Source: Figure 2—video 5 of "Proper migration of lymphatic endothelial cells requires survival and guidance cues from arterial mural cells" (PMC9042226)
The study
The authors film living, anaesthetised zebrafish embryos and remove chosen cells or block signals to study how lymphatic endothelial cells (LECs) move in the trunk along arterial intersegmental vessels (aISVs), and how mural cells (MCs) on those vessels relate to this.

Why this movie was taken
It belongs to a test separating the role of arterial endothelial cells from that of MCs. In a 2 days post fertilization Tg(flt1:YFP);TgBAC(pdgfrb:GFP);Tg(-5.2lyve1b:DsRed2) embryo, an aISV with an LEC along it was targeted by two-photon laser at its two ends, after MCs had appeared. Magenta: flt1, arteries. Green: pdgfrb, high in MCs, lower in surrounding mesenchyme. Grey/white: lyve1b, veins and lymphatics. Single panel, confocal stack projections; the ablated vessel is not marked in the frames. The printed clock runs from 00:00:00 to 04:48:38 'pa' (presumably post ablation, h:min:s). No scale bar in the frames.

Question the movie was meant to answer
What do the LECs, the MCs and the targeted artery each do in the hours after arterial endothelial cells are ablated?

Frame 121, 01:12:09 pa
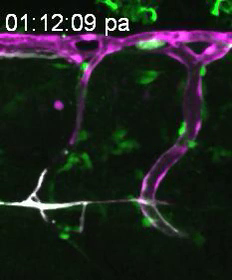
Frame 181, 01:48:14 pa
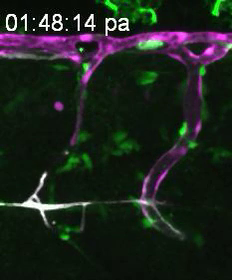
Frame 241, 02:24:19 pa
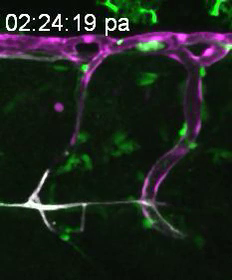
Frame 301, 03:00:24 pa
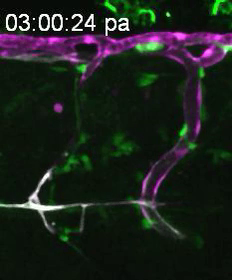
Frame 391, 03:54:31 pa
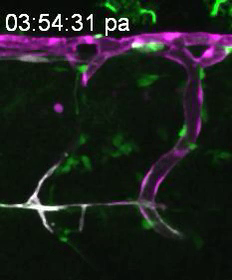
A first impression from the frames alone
The damaged artery stays attached for over two hours, then disappears within one imaging interval. Seen: the flt1-positive stump thins and keeps a bright lower end until 02:24. At 02:42 only a short dorsal stub remains, with a bright tip and no new flt1-positive fragments. Before this, the flt1-rich body on the other side of the root shrinks away and the lumen in the remaining branch reaches further down. Inference: the delay suggests a thin endothelial cable held by a lower anchor that failed and recoiled, perhaps loaded by pressure from the open dorsal end, rather than gradual death from the laser. Loss of YFP after membrane rupture remains possible.

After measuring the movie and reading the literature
Laser-damaged artery segment persists, then vanishes abruptly
In one laser-damaged zebrafish artery, a cut-off length of its wall stayed almost unchanged for about two and a half hours and then lost its fluorescence between two pictures 18 minutes apart; the movie does not show whether it snapped back, crawled away or burst.

The mechanism cannot be tested here: there is no fast imaging, death dye, second endothelial label, macrophage label or flow stop. The one test available for recoil, whether signal moves into the stub, came out against it but is not decisive.

What is seen, in 1 of 1 ablated vessel: after two-photon targeting, a flt1-positive stump hangs from the dorsal root and ends bluntly above the myoseptum. Its tip moves only from row 142 to 138 over 144 min, then is gone at 162 min. Contiguous signal retreats from row 139 to 82, about 38 um on an inferred scale. The segment's flt1 index falls to about 1% while the neighbouring artery keeps a ratio of 1.04. Landmarks stay still, so this is not drift or bleaching. The movie has 17 time points 18 min apart, so the loss may have taken seconds or minutes.

Some details of the first reading fail. The stump narrows by at most a pixel and dims no more than its neighbour. The stub's lumenised growth comes mostly after the loss. The left root body does shrink beforehand.

The anchored-cable recoil is not supported. Root plus stub falls from 80855 to 68105, and the DLAV above does not gain, while the segment falls from 13469 to 1999. The lower end already looked free and crept upward. Several results also count against my preferred reading, loss in place by delayed rupture or death (about 45%): the stub lost signal too, a similar root drop occurred at 72-90 min without collapse, the residue at the old tip is weak and not specific, and the upward creep suits retraction by a living cell (about 20%). Recoil 20%, phagocytes 10%, artefact 5%. Projections do not conserve mass.

No other listed movie ablates an artery. In 1 unablated aISV, no step lost more than 5%; a second control movie was unusable.

The source stills show stump at 1.5 h and stub at 3.6 h. One of 4 plotted aISV traces drops from about 44 to 4 um between 120 and 180 min, probably this event, though other points of the trace disagree with the pixels. Figure 2 and its supplement 2 show only mural-cell ablation. The text mentions only regrowth. By inference, this one vessel still held flt1-positive wall for the first half of the movie, which qualifies 'absence of aECs' here.

Vessel detachment, endothelial death and bridge resolution are known in pruning. What is left as new is one timed example after laser injury.

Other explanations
(1) Passive elastic recoil after a lower anchor fails, about 20%. For: loss within one interval; bright tip on the stub at 162 min. Against: no gain in stub, root or DLAV; the lower end already looks blunt and free with no clear flt1 link to the white spot; it creeps up 4 px beforehand. Seconds-scale recoil is unresolvable here. (2) Active retraction of a living cell, about 20%. For: creep 142 -> 138; about 38 um in 18 min (at least about 2 um/min); retraction of a last bridging cell is known in pruning. Against: the same missing signal. (3) Phagocyte removal, about 10%: no label; nothing for or against. (4) Artefact, about 5%: neighbour, round body and landmarks are stable, and the figure stills show stump at 1.5 h and only stub at 3.6 h. Pressure loading: untested, no flow channel.

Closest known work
Nearest opened: PMC3795766 (Kochhan 2013): a zebrafish eye vessel becomes partly unicellular, detaches and regresses, with 1-2 endothelial cells dying; differs in being developmental and flow-related. PMC4401649 (Lenard 2015, opened): pruning ends when a last bridging cell's contact resolves and it joins the other branch; differs in cause. PMC6028026 (Gurevich 2018, passages opened): laser-cut ISVs at 4 dpf, macrophages in the gap, repair; no delayed one-step loss in passages read. PMC8175085 (passages opened): ISV ablation, Erk, macrophages by 3 hpa; none in passages read. PMC9042226 (source, opened): stills and probably the plotted drop. PMC4401640 not opened (abstract only). Left as new: one timed example of abrupt loss about 2.4 h after laser injury, without mechanism.

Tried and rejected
Drift, focus, bleaching (stable neighbour, landmarks, round body); splice (figure stills agree). Signal budget for recoil: no gain, but noisy and not mass-conserving, so not decisive. Codec test on the residue: steady across held frames, no keyframe at the right time, undecided. A centreline sum that caught the round body was replaced in checks. Fig 1-video 1 rejected as control. Ten searches returned no paper on delayed one-step loss after ISV ablation, which is weak evidence of absence.

